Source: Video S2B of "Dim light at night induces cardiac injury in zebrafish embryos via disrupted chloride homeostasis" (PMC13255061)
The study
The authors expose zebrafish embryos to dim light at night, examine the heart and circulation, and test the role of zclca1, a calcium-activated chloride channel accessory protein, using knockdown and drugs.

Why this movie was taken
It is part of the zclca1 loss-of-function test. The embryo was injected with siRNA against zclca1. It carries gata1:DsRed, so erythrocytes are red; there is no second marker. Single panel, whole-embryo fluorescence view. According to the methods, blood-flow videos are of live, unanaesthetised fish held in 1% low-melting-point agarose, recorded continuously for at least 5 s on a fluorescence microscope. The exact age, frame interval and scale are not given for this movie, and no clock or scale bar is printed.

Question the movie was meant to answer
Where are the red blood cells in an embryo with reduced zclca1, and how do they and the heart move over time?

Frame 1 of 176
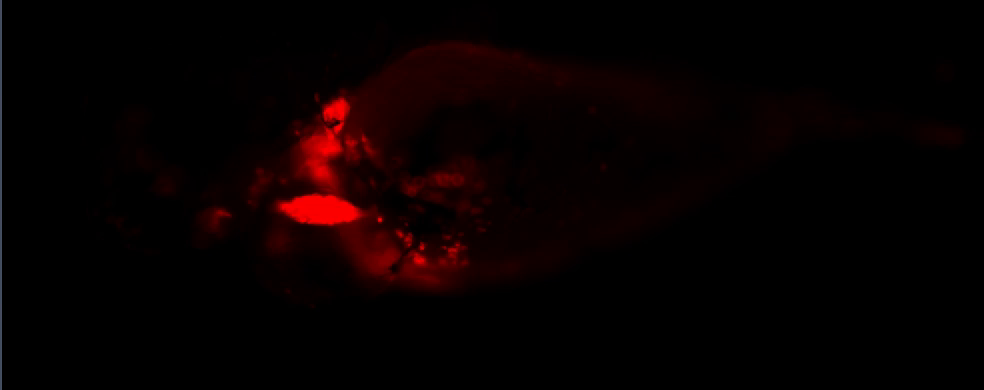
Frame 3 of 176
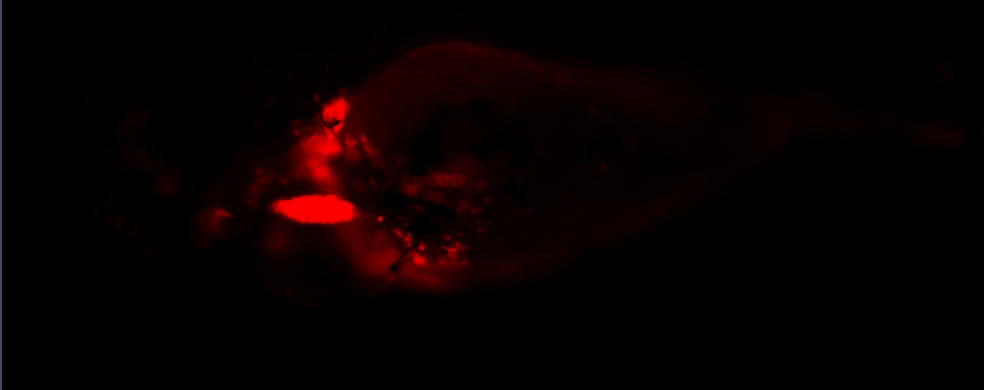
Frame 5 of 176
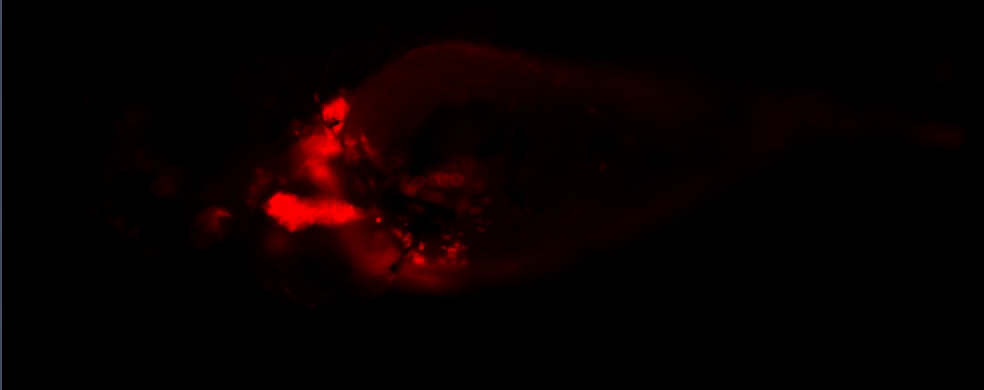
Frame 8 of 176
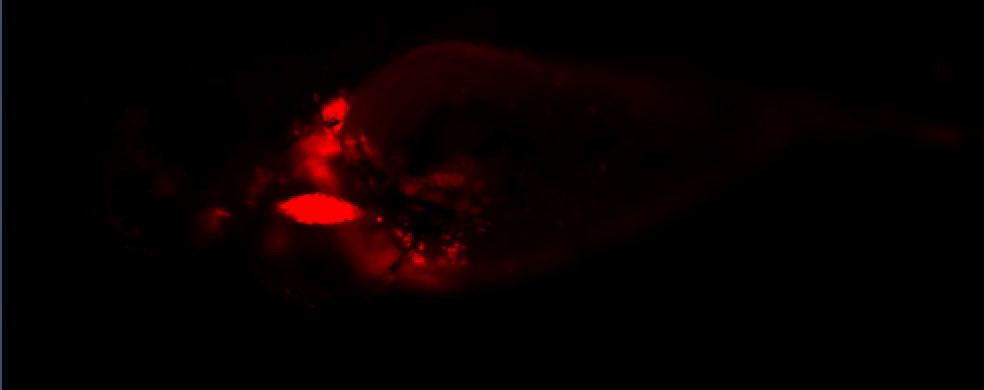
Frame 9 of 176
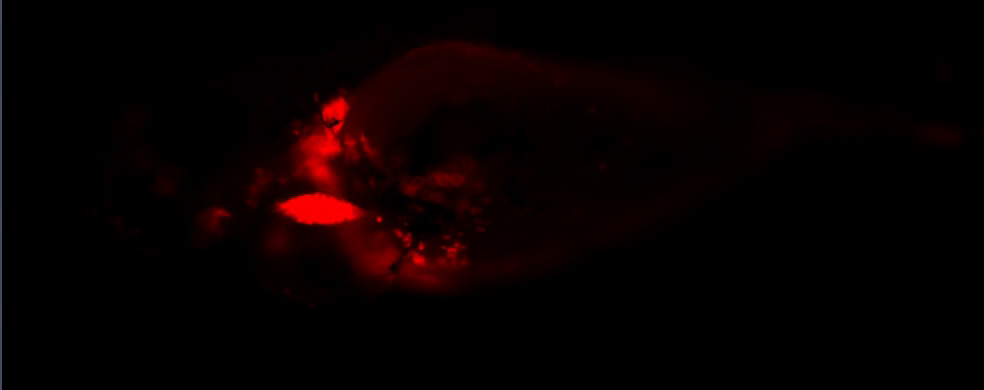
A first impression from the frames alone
The trunk looks empty rather than full of stalled blood, which suggests blood once circulated and later collected near the heart. Seen: erythrocyte signal is strong in and around the heart, while the trunk and visible tail show only a faint glow, without a stationary column. Established: primitive zebrafish erythrocytes arise largely in the trunk's intermediate cell mass, and need flow to spread through the vessels. Inference: if flow had never started, many cells should still lie in the trunk. Finding them at the heart instead suggests earlier circulation that later declined, with cells draining or being pumped towards the venous pole and not redistributed. That would make this a failure of maintaining circulation, not of starting it. Low erythrocyte number, the dim display and tail tissue outside the view are alternatives.

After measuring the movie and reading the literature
Blood sits by the heart, tail nearly empty
In the one zclca1-knockdown zebrafish embryo filmed, most red-cell signal sits in and beside the beating heart and little is seen in the tail, but a single short clip cannot tell whether blood once circulated there and later drained away.

The test that the first reader's history needs, an embryo followed from the onset of circulation, does not exist among these movies, so 'circulated first, collected later' cannot be judged.

What is seen is narrower. In the one knockdown embryo, 85% of red signal lies in the front half of the frame: a beating heart tube, a bright pool above it that is probably the inflow vein, and cells on the anterior yolk. The visible tail holds 1.9-2.5% in all 176 frames; the scramble control, clipped to the same black level, holds 6.5-8.2% in all 209. With that clipping the glow of the dorsal yolk is equal, yet the brightest tail pixels are three times dimmer in the knockdown. None of the five other movies has so empty a tail. The deficit is thus probably real, though part is display, and the tail is blurred and cut by the frame.

The tail is not free of stationary signal. Brightening reveals a persistent patch, and the edge of another, drifting roughly with the body. It may be stalled cells or autofluorescence. Control-like movement is absent: 0 of 53 tail tiles pass a level reached by 45 of 65 tiles in the dimmed control. Yet 13 of 53 are slightly above the yolk reference, so faint motion is possible.

The heart shifts blood between chambers, which fill alternately. This fits the paper's flow activity of about 1% against 18.5% and its sparse trace in Figure S4. Saturation prevents measuring output. Figure 3F shows fewer red cells in a knockdown heart, which sits awkwardly with this bright one.

The inference from location to history is unsafe. tnnt2a mutants, with heart arrest noted at 24 hpf, have red cells stacked in the chambers by 72 hpf. Cells at the heart therefore do not prove earlier flow. But prkd2 mutants do start and then lose circulation, so the reader's history remains possible, as does weak flow throughout. The nearest known result is heg1, where cells pool in heart and tail veins together while tail movement nearly stops.

The source paper reports the flow loss, but in the parts examined does not map the cells along the body or follow them over time. What remains new is one embryo's heart-heavy, tail-poor pattern; its cause and history are untested. Imaging the same embryos from 24 hpf, whole tail in view at fixed exposure, would settle it.

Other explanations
Histories (these three are alternatives within or around the best explanation and sum to 100%):
1) Circulation began and was later lost, cells draining to the heart (first reader): about 35%. For: beating heart, cells in inflow region. Against: no time course; a static tail patch may be stalled cells, the reader's own kind of refuting evidence.
2) Effective circulation never began: about 25%. For: tnnt2a mutants with heart arrest noted at 24 hpf have red cells stacked in the heart chambers at 72 hpf (PMC6918781), so cells at the heart do not prove earlier flow. Against: this heart does beat, and so much blood near it suggests some transport.
3) Weak, partial circulation throughout: about 40%. For: S4 blips and 13 of 53 tail tiles slightly above reference. Against: 0 of 53 tiles at control-like movement.
Measurement rivals (may coexist):
4) Display, focus and field of view make the tail look emptier: certainly contributes; sole cause about 20%, because a 3-fold gap remains after matched clipping with dorsal yolk equal.
5) Few erythrocytes or delayed development: about 25% contributory. Total recorded signal is about half the control's, but exposure is unmatched and the heart saturated.

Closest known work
Nearest: PMC7696531 (opened by passages), heg1 mutants: red cells accumulated in heart AND posterior cardinal and tail veins, DanioScope movement almost abolished. Same: cardiac pooling with loss of tail flow, same readout. Differs: tail veins congested there, nearly empty here.
PMC6918781 (opened by passages): tnnt2a mutants, red cells stacked in arrested heart chambers at 72 hpf, and still stacked when beating was partly restored. Same: blood held in a heart without useful circulation. Differs: gene; no whole-body map in passages read.
PMC7969590 (opened by passages): prkd2 mutants start flow, then lose it by outflow stenosis with regurgitation and oedema. Same as the proposed history; differs in being staged over time.
PMC3197495 (abstract opening only): beta-lapachone, erythrocyte death and heart defects.
One CLCA1/zebrafish search returned no zebrafish heart paper but the source. What is left as new: only the heart-heavy, tail-poor distribution in one zclca1-knockdown embryo.

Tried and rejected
Display as the sole cause: rejected by matched clipping and the yolk reference, with the reservation that dark yolk is not equally matched. Beat-linked movement in tail patch, tail base, dorsal band and yolk: none found, largest lagged correlation 0.16. A claim of complete stillness: dropped because 13 of 53 tail tiles slightly exceed the yolk reference. Whole-tail frame-difference activity: discarded, since the knockdown (0.053) is not the lowest, mmc7 gives 0.030 at a different frame cadence. Total-red comparison: uninformative because of exposure and saturation. Searches for circulation-onset papers on erythroid release found nothing relevant.

